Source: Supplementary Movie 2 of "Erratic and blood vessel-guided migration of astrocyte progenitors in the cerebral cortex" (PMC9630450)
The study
The authors label cells born in the ventricular zone of the embryonic mouse cortex by in utero electroporation and film them in brain slices and in living embryos to learn how astrocyte progenitors move.

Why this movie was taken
To film neurons and astrocyte progenitors, labelled differently, in the same slice. Mouse embryos were electroporated at E15 and coronal cortical slices (250 µm thick) were filmed by confocal microscopy 3 days later. Green: EGFP driven by the neuronal Tα1 promoter. Magenta: turboRFP, switched on by Cre under the human GFAP promoter. This promoter is also active in some ventricular zone cells, so only magenta cells without green are counted as astrocyte progenitors; cells with both colours look whitish. Single panel; several focal planes are merged (about 50 µm deep by the general method). The printed clock runs from 00:00 to 24:45 (h:min), about 15 min per frame. No scale bar, layer names or orientation are marked in the frames shown.

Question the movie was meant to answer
How do the green cells and the magenta-only cells move within the slice, and are their paths alike or different?

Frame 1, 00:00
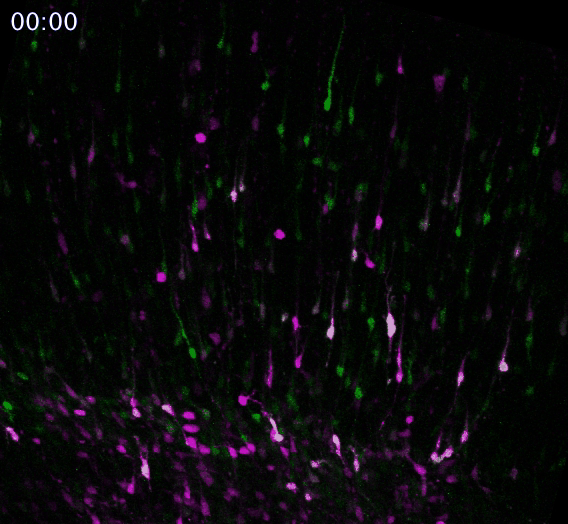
The developing cortex is caught here while its ventricular germinal zone is supplying neurons and beginning to supply astrocyte progenitors, about three days after labelling at E15. Radial glia divide near the ventricle, and in normal development their neuronal daughters pass through a multipolar phase, become bipolar and climb radial glial fibres toward the pia, pulling the nucleus up behind a leading process. How young astrocyte progenitors spread is far less clear, and following both populations in one slice tests whether they share that route.

The Tα1-EGFP neurons already look like climbers: many have spindle-shaped bodies with one long process, nearly all parallel, which suggests that the pia lies in the direction they point. Many double-labelled cells have the same form, as expected of neurons born from hGFAP-expressing progenitors. TurboRFP-only cells are more varied. They crowd the deep region, probably the intermediate and subventricular zones, where many bodies lie oblique or sideways, while others are scattered among the neurons higher up. Some of those are rounded or irregular with no obvious leading process, but several are slender and radial, so shape alone does not separate the lineages, and faint EGFP could be missed. A single frame shows polarity, not movement; the paths are still to be seen.

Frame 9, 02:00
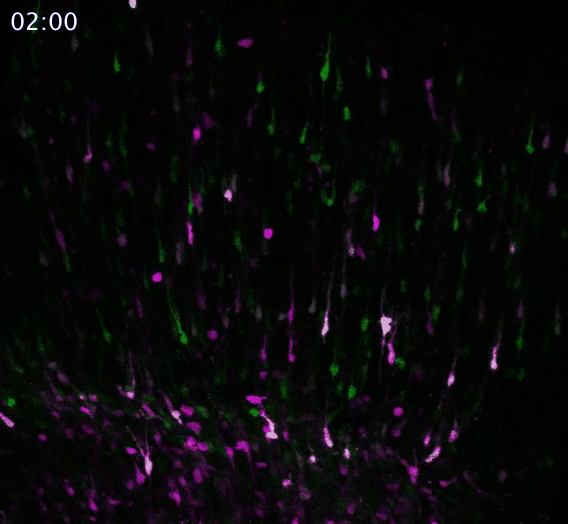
The neurons are moving by shortening the distance between soma and leading tip. A Tα1-EGFP neuron high in the slice drew its body pia-ward by more than a soma length while the process ahead shortened, slowing toward the end. This suggests somal translocation, with motors probably hauling the nucleus forward. Another deeper neuron advanced less, and many barely moved beyond the shared slice drift, consistent with intermittent climbing.

Some turboRFP-only cells are less committed to that axis. One near the top swung its elongated body from radial to sideways without climbing, a wedge-shaped neighbour stretched a long extension toward the ventricle, and several round cells stayed put. One deep spindle resolved into two bodies by about 00:45; the upper then moved pia-ward while the lower lagged. This is probably a division, as expected of a cycling progenitor, though fragmentation or overlap is possible without a chromatin marker.

A large double-labelled cell stalled, pulled in its long process and sprouted short ones, so shape is not fixed in that population either. Two hours is too short to define paths.

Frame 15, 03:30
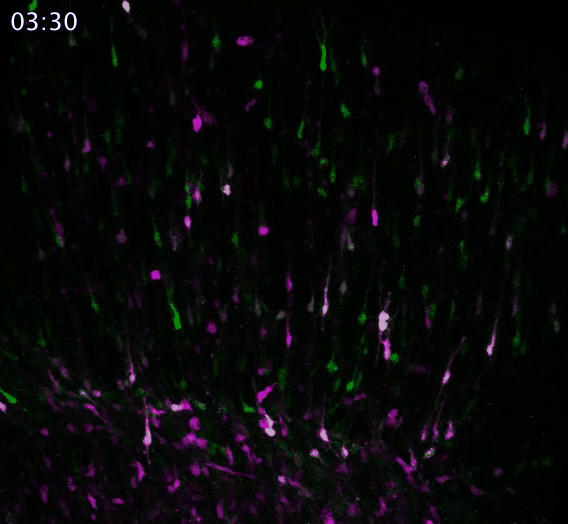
The turboRFP-only population now clearly includes cells that climb. Two of these cells, in tandem on the same radial line, both advanced toward the pia, the upper by nearly twice as much, so the gap between them widened. Radial movement is therefore not exclusive to the neurons, and my earlier contrast holds for only some putative astrocyte progenitors. At the edge of the deep crowded region, another turboRFP-only cell bent from sideways to obliquely pia-ward as its process swept round, probably exploring by remodelling its protrusions. The rounded cells in mid-slice moved no more than the shared drift.

A deep double-labelled cell lost its forked processes, became bipolar and jumped pia-ward mainly between 02:30 and 03:00, leaving a short trailing process. This resembles the multipolar-to-bipolar switch and saltatory soma advance known in neurons. A Tα1-EGFP neuron above it crept upward, its leading process shortening and thickening as the soma followed.

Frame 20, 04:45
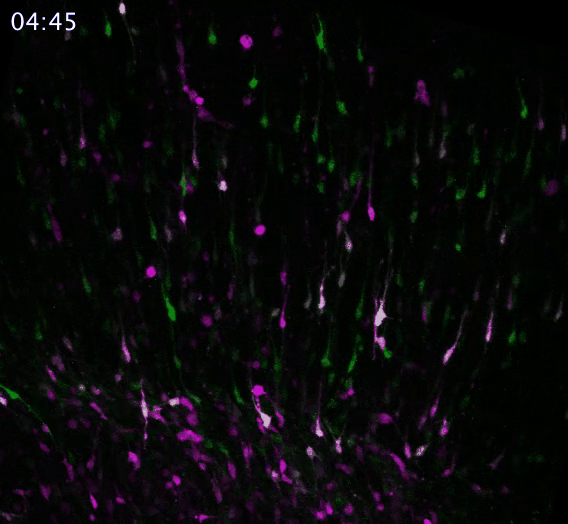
The turboRFP-only cells are now reshaping themselves in ways the climbers nearby are not. High in the slice, a turboRFP-only cell that had sat round since the start extends a long, curved process pia-ward from about 04:00, and its bright body moves up along it, past a dim wedge-shaped cell lying against it. It is probably tracking some substrate, perhaps a vessel, but none is labelled. Near the top, the cell that had swung sideways rounds up, as does the deep cell that had turned obliquely pia-ward, which withdraws its process with little net climb. Rounding could precede division or simply mark a pause.

The tandem turboRFP-only pair still climbs radially, but now the lower cell gains on the upper, so advance is intermittent in each. Several double-labelled bipolar cells move pia-ward, one by several soma lengths, while the large stalled one regrows a long pia-ward process, suggesting its arrest was temporary. A deep Tα1-EGFP neuron swings from sideways to radial, so reorientation alone does not distinguish the populations.

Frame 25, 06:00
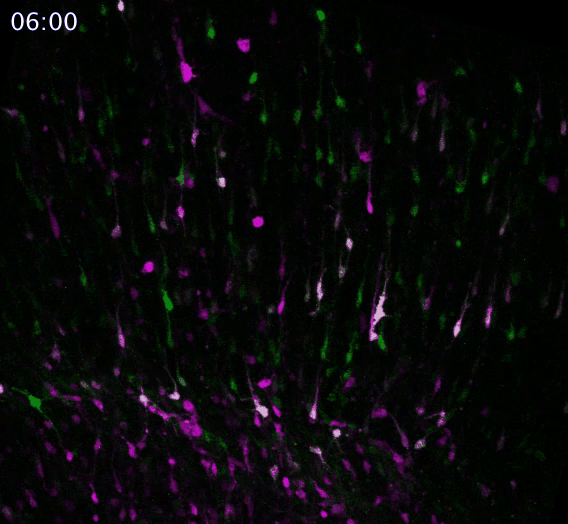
The system is revealing two ways of advancing: neurons mostly hold to radial tracks, while some turboRFP-only cells move in bursts and change shape freely. One such cell in mid-slice surges pia-ward by several soma lengths, veers sideways past a slower, radially aligned turboRFP-only neighbour, and by 06:00 has short forked processes. Probably it releases one hold and probes for another, but the substrate is unlabelled. High up, the bright body of the curved cell ascends until about 05:30, then condenses and slows, while the dim wedge it had lain against stays behind. The rounded cell beside it has not divided.

Neurons are not uniformly radial either: a deep Tα1-EGFP cell jumps sideways, mainly between 05:30 and 05:45, and becomes stellate, consistent with the multipolar phase. Nearby, a double-labelled sideways cell raises a pia-ward process before its soma climbs appreciably, while another that already has one ascends smoothly.

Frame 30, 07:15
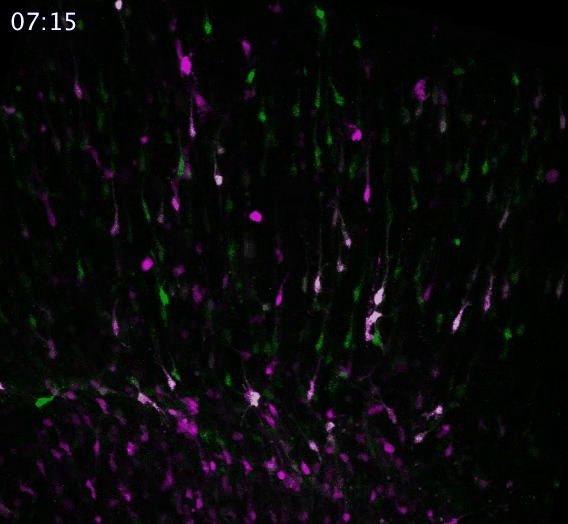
The migrating cells are alternating between polarised climbing and exploratory pauses, in both populations. The mid-slice turboRFP-only cell that had forked takes another oblique advance pia-ward, spread over 06:00 to 06:45 rather than made in one jump, then stops with a curved process, while its radial neighbour gains less than a soma width. This fits probing, release and re-gripping. Near the top, the rounded turboRFP-only cell elongates again, mainly after 07:00, without visible division, so its rounding looks more like a pause. The high curved cell remains stalled.

At the deep border, one double-labelled cell swells, loses its dominant pia-ward process and becomes stellate, while another beside it lengthens and climbs about a soma length. The stellate Tα1-EGFP cell becomes a sideways spindle, so its multipolar state was transient, but it has not yet turned radial.

The large double-labelled "cell" resolves into two bodies by 06:45, the upper carrying the long process. A turboRFP-richer body already lay against it in the first hour, so overlapping cells are more likely than division; the stall and regrowth probably belong to the upper cell.

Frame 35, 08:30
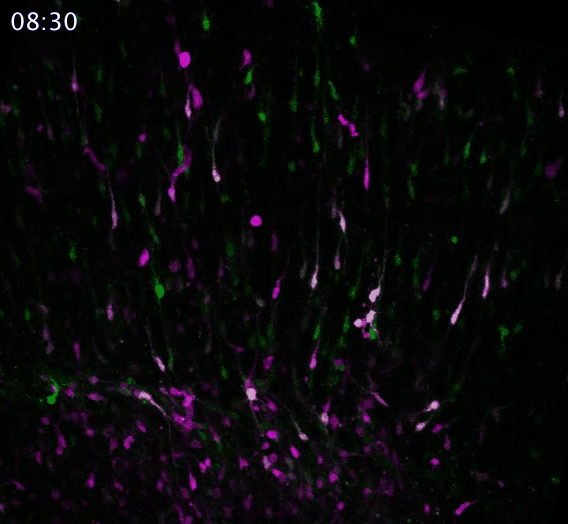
The climbers advance in steps while shape-shifting cells re-form an axis. At the deep border, a turboRFP-bright, weakly double-labelled spindle jumps pia-ward mainly between 07:30 and 07:45, then creeps on behind a process. This fits saltatory soma advance. The stellate double-labelled cell beside it loses most side processes by about 08:15, leaving one pia-ward and one ventricle-ward. It has become bipolar but hardly climbed, so polarity precedes movement here. The sideways Tα1-EGFP spindle likewise bends upright, mainly after 08:00.

The mid-slice turboRFP-only cell uncurls after 07:45 and stretches obliquely into a kinked shape, while its radial neighbour climbs about a soma width; each keeps its own style. A rounded mid-slice turboRFP-only cell, still since the start, slides just over a soma width ventricle-ward by 08:00 without a visible process, so a round shape need not mean arrest. A deep turboRFP-only cluster opens from a clump into a loop, perhaps by extending along or around an unlabelled vessel, though overlap could mimic this.

Below the large double-labelled body, its partner breaks into rounded pieces and specks. Degeneration now seems more likely than division, without excluding overlapping cells or debris being cleared.

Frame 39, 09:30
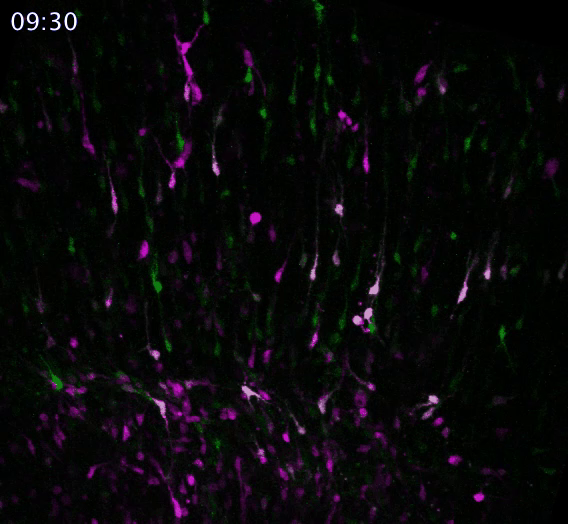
The clearest change is in the high turboRFP-only cell, which ends its rounded pause by rebuilding polarity. From 08:45 it sprouts protrusions, and by 09:30 it is Y-shaped, with two pia-ward arms on a stretched body. It probably probes two routes before committing, since its body has hardly climbed, and no division is apparent. The bulk at its lower end is probably not its own: the wedge-shaped cell still lies there, and a double-labelled neuron has climbed up against it. Lower down, another turboRFP-only cell swaps an oblique shape for a compact soma behind a long radial process, whereas one near the ventricle slides sideways and rounds up.

At the deep border, a double-labelled soma moves about a body length obliquely toward the ventricle along its existing process, so double-labelled cells are not always climbing either, although another higher up keeps advancing pia-ward. The Tα1-EGFP cell that bent upright now extends fine pia-ward processes.

The double-labelled cell I called bipolar sprouts processes again, so that polarity was transient or partly an overlapping turboRFP-rich cell. The kinked mid-slice turboRFP-only cell separates into rounded beads, possibly early degeneration, though contraction could look similar.

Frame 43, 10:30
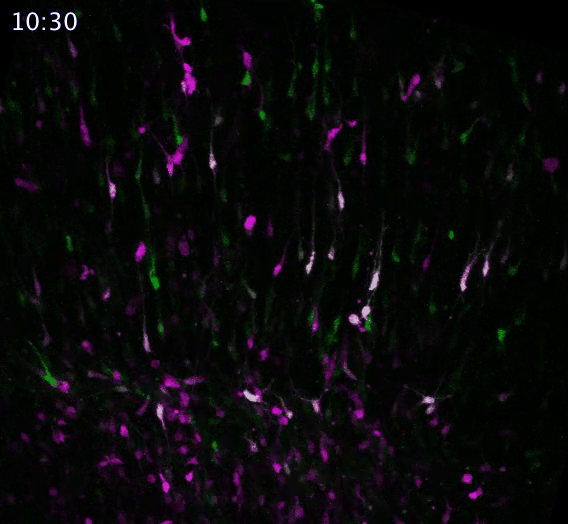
The turboRFP-only cells keep testing and dropping routes, while several double-labelled cells consolidate one. The high, two-armed turboRFP-only cell loses one arm and keeps the other, and only a thin strand now joins it to the wedge cell and neuron below, which fits separate cells lying in line. The kinked cell that had beaded re-forms a stretched body by 10:30, but now pointing ventricle-ward and leaving a small piece behind; contraction followed by a reversal fits better than degeneration. Below it, a rounded double-labelled cell becomes a spindle behind a long pia-ward process and begins to climb toward it. Another, just above the deep border, loses its side branch and draws its soma into line with its radial process, mainly after 10:15.

In the deep region, a turboRFP-only cell slips sideways from beneath the formerly stellate double-labelled cell, supporting the overlap I suspected. Another slides pia-ward past a double-labelled cell that is spreading processes sideways, and one nearer the ventricle shifts obliquely ventricle-ward against the drift. Movement among turboRFP-only cells is thus multidirectional, with radial climbing only one option.

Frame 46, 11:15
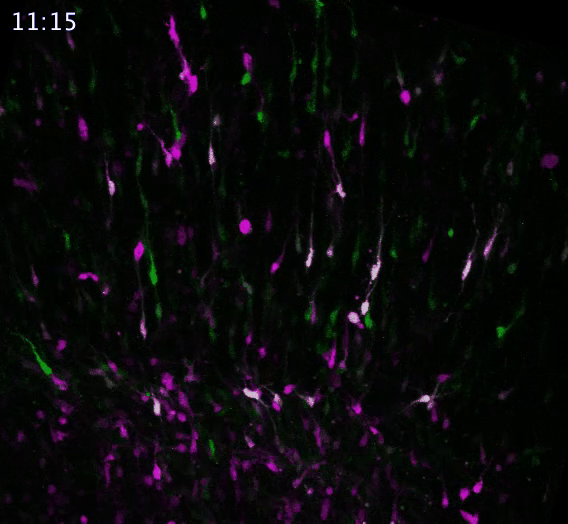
Radial climbing continues while turboRFP-only cells switch between rounded, branched and spindle forms. The high turboRFP-only cell loses its remaining side bump and straightens into a rod with one pia-ward arm, its lower end again overlapping the bodies below. A slender turboRFP-only cell nearby climbs most of a soma width in small steps, continuing an ascent that began by 07:15, whereas one near the top withdraws its oblique body into a ball at its ventricle-ward end. The cell that had been kinked slides about a soma width ventricle-ward, on the same radial line as the double-labelled neuron rising from below.

At the deep border, another turboRFP-only cell becomes broad and triangular by 11:00 and is still broad at 11:15, with a point drawn out pia-ward, beside a separate slender radial cell. It may be choosing an axis, but its soma has not moved. Two double-labelled climbers side by side advance unequally, widening their lead. The deep double-labelled cell with spread processes simplifies to an oblique bipolar shape without climbing. Crowded turboRFP-only cells beside its neighbours reshuffle too quickly to track individually.

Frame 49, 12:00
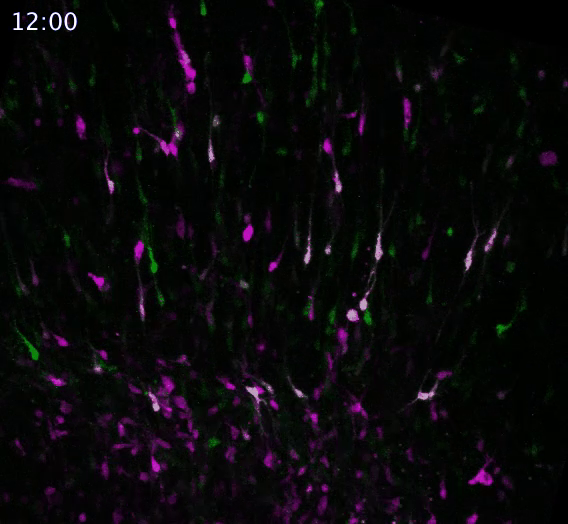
Route choice diverges further: neuron-like cells pull their bodies along processes already laid toward the pia, while several turboRFP-only cells travel the opposite way. The cell near the top that had balled up re-forms a rod after 11:30 and slides about a soma length ventricle-ward, so that rounding looks like preparation for a reversal rather than division. The once-kinked cell slides a further soma width ventricle-ward toward the rising double-labelled neuron, and the rounded mid-slice cell slips about as far the same way, still without a visible process.

At the deep border, one double-labelled cell drops side processes, extends a long oblique pia-ward one, then draws its soma along it by 12:00. The triangular turboRFP-only cell beside it narrows to a radial spindle between 11:30 and 11:45. Higher up, another double-labelled cell climbs fast until 11:45, then slows as its leading process forks. A Tα1-EGFP neuron advances steadily but obliquely, so neuronal paths need not be strictly radial.

Toward one flank, a separate arched turboRFP-only cell contracts into a compact, pointed body. Near the ventricle, two turboRFP-only bodies come together as one spiky triangle, probably by contact or overlap.

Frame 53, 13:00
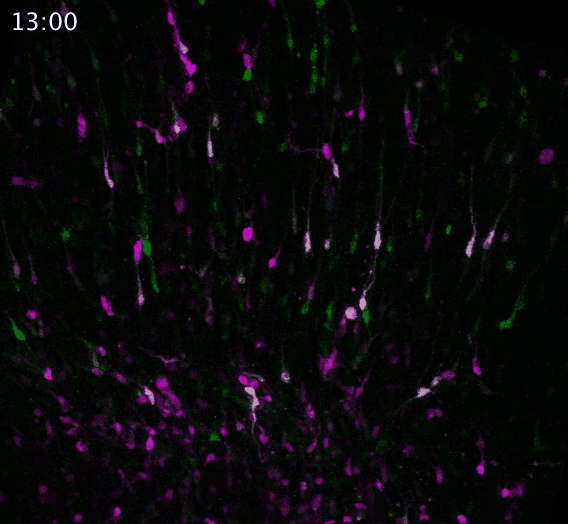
The turboRFP-only cells now cross the slice in opposite directions. Near the ventricle, the spiky triangle resolves by 12:30 into at least three bodies, supporting contact or overlap. One appears to leave in steps, taking its largest after 12:45, and ends several soma lengths pia-ward as a radial spindle; identity is probable at 15 min sampling. Meanwhile the compact, pointed cell toward the flank slides about two soma widths ventricle-ward, against its neighbours. Below the large rounded double-labelled body, another stretches along the radial axis, then gathers into a spiky form at its deeper end by 13:00, probably releasing its upper hold.

A Tα1-EGFP neuron climbs past a nearly stationary turboRFP-only cell, and the oblique neuron keeps advancing.

The once-kinked turboRFP-only cell ends its ventricle-ward slide next to the rising double-labelled neuron and, from 12:15, throws a long process sideways, so a change of leading side follows the halt. Higher up, the reversing rod grows a ventricle-ward extension, strengthening that reading. At the deep border, a double-labelled cell merges several ventricle-ward processes into one thick one, so polarity there need not point piaward.

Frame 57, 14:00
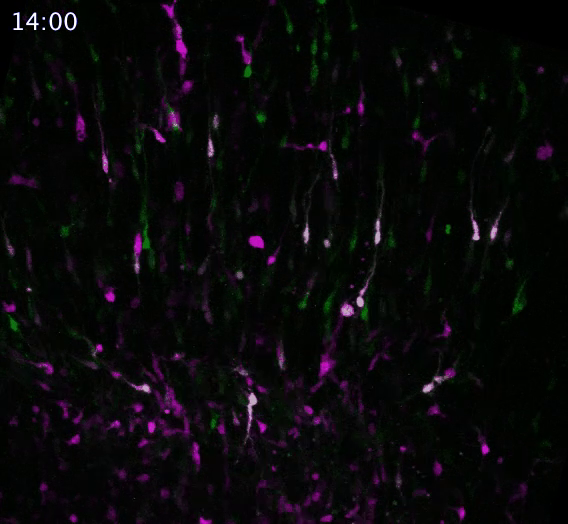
The turboRFP-only cells keep changing direction, while neuron-like cells follow their leading processes. At the deep border, one turboRFP-only cell climbs more than a soma length by 13:15, then turns sideways, slides laterally and ends with a process pointing pia-ward again. The reversing rod bends and becomes three-armed by 14:00, probably pausing to probe rather than continuing ventricle-ward. The rounded mid-slice cell slips about another soma width ventricle-ward, ending roughly five below its first place. By contrast, a double-labelled neuron-like cell steadily hauls its soma pia-ward toward a nearly stationary turboRFP-only cell. A rounded one at the deep border becomes a spindle and climbs about a soma length, mostly after 13:45, and its spiky neighbour keeps one oblique pia-ward process.

The thick ventricle-ward process persists without moving its soma. High up, the once-kinked turboRFP-only cell with the sideways process parts from a double-labelled cell, so they were overlapping, and a round body parts from the lower end of the long rod, confirming separate cells there too.

In the deep region, crowded turboRFP-only bodies stretch into one oblique strand by 13:30, perhaps along a shared unlabelled track. The spiky cell beneath the large rounded body lengthens both ways, so my suggested release was temporary or incomplete.

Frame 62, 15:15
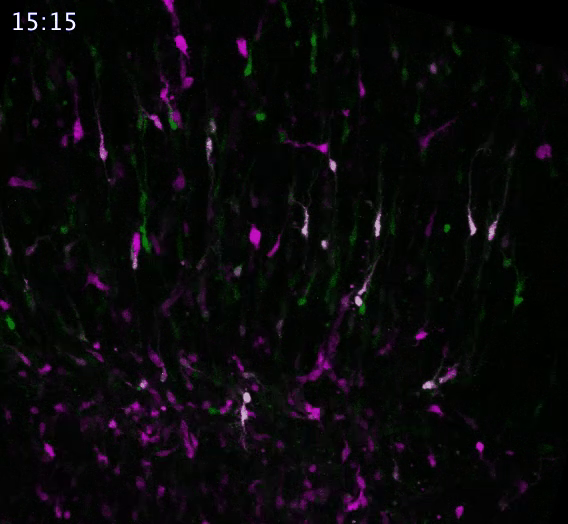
The clearest traveller is now a turboRFP-only cell moving ventricle-ward. From 14:15 it appears to leave the side of a double-labelled neuron-like cell, slide down for several soma lengths, fastest between 14:45 and 15:00, and become spiky in the crowded deep region. Its speed fits release and rapid re-gripping, though identity is only probable at this sampling. At the deep border, the turboRFP-only cell with a pia-ward process abandons it and again slides sideways. The three-armed former rod becomes one oblique shape with a pia-ward arm, so its reversal was not a lasting commitment.

Most neuron-like climbers meanwhile advance little beyond drift while keeping radial processes. The deep double-labelled cell forms a swelling in its ventricle-ward process; this could prepare soma translocation, though an overlapping cell is possible. Its neighbour withdraws its long oblique process and dims.

The large rounded double-labelled body disappears by 14:15, through death or departure from the imaged volume, while the turboRFP-only cell below spreads and branches at its deep end.

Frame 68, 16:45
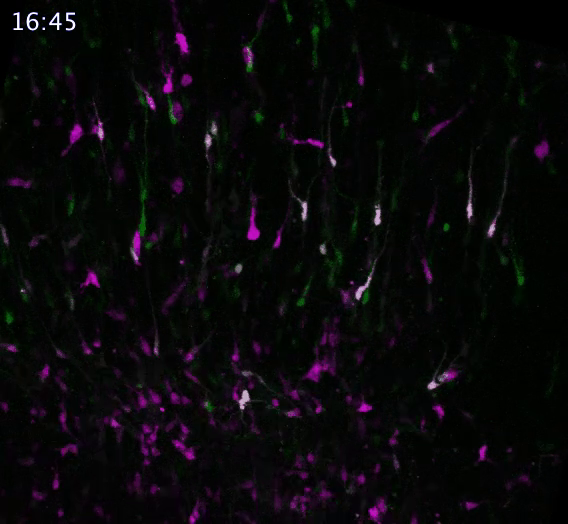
The turboRFP-only cells keep switching axis, and one converts sideways wandering into a fast radial climb. At the deep border, the cell last seen sliding laterally trails a ventricle-ward process at 15:45, then moves pia-ward by several soma lengths, mostly between 16:00 and 16:30, and slows as a radial spindle. Such a burst fits rear release and forward re-gripping. In the deep region another rounds up, sends a thin process ventricle-ward, becomes oblique by 16:15 and slides sideways instead, so its first process did not set its route. The plump, rounded mid-slice cell, which had earlier slid ventricle-ward, grows a pia-ward process by 16:15 and lengthens it by 16:45 with little body movement, so it too is changing its leading side. The high sideways cell shortens its long process.

In the deep double-labelled cell, the swelling rejoins the soma as the ventricle-ward process retracts, so my suggestion that it prepared ventricle-ward translocation now looks wrong, although an overlapping second cell remains possible. One neuron-like double-labelled cell advances modestly behind its radial process; most others hardly exceed drift, consistent with intermittent climbing.

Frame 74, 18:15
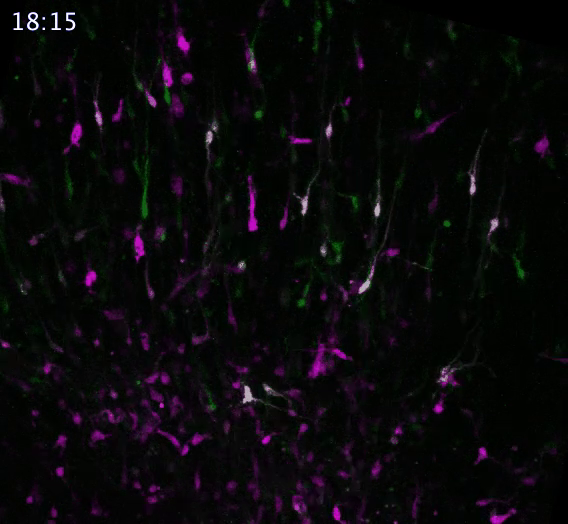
The double-labelled, neuron-like cells keep to radial climbing while turboRFP-only cells switch between climbing and sideways movement. At the deep border, the turboRFP-only cell that had just burst pia-ward abandons that axis: it bends sideways by 17:00, takes an oblique step by 17:15, pauses, then from 17:30 creeps sideways as a compact cell by nearly two soma widths toward a double-labelled neuron. Another rises from the deep crowd and, after 17:45, veers sideways beside an irregular turboRFP-only cluster, perhaps changing substrate. Yet a slender turboRFP-only spindle climbs steadily behind a radial process, so directed ascent remains possible in this population. Alongside it, a weakly double-labelled cell climbs several soma lengths, slowing as it goes.

Higher up, two double-labelled cells advance about a soma length along existing processes. At the deep border, however, another sprouts curved branches with little climb. In the deep region, what looked like a process arching beside a bright double-labelled cell gathers into a distinct body sliding obliquely ventricle-ward, so it is probably a second cell. The plump mid-slice cell thickens its pia-ward process but barely moves its soma.

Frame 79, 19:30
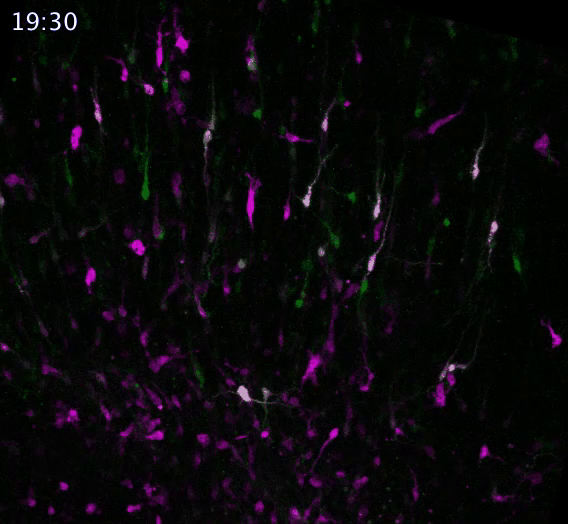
The slice again shows turboRFP-only cells reorienting before they climb, while neuron-like cells advance along established processes. The plump mid-slice turboRFP-only cell finally shifts its body pia-ward, mainly after 19:15, leaving a tapered rear and a forked front. Its long wait now looks like preparation for movement. At one lateral edge of the deep border, a sideways turboRFP-only cell rounds up, then climbs about a soma length with a curved process ahead. Near the top, a compact one climbs several body lengths, then sends a process sideways.

A weakly double-labelled L-shaped cell withdraws its sideways foot by 18:45 and ascends radially. A brighter neuron-like cell moves more than a soma length along its process, revealing a separate Tα1-EGFP cell behind it, and another Tα1-EGFP neuron climbs steadily.

The irregular turboRFP-only cluster loses its sideways arm and builds a long pia-ward extension from 19:00; one cell is probably stretching, but a second body overlaps. The deep double-labelled cell extends sideways processes without migrating.

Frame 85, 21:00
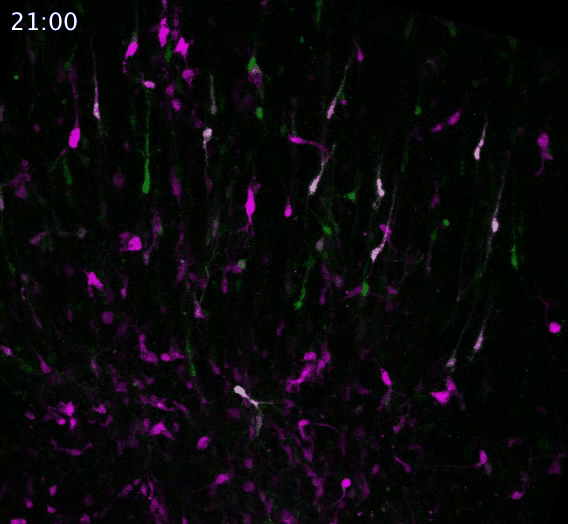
The turboRFP-only cells again break from the radial axis in both directions. In the deep region, one follows its ventricle-ward process for several soma lengths, fastest before 19:45, then veers obliquely and ends compact. At the deep border, another climbs about a soma length by 20:45, throws a long process obliquely back toward the ventricle, and has shifted its soma that way by 21:00. This fits a quick switch of the leading side. Near the top, one straightens from sideways to radial and climbs after 20:15. The plump mid-slice cell finishes its short rise by about 20:15, shortens its forked front without losing it, and grows a thin branched foot ventricle-ward, so it now probes at both ends.

Several double-labelled, neuron-like cells meanwhile advance up to a soma length along radial paths. The curved-branched one at the deep border resolves after 20:30 into two bodies, each with a pia-ward process. Overlapping neurons or a division could explain this, so my single-cell reading is doubtful.

The irregular turboRFP-only cluster loses its pia-ward extension and separates into several bodies. Beside the deep double-labelled cell, the second body shifts ventricle-ward, supporting overlap there.

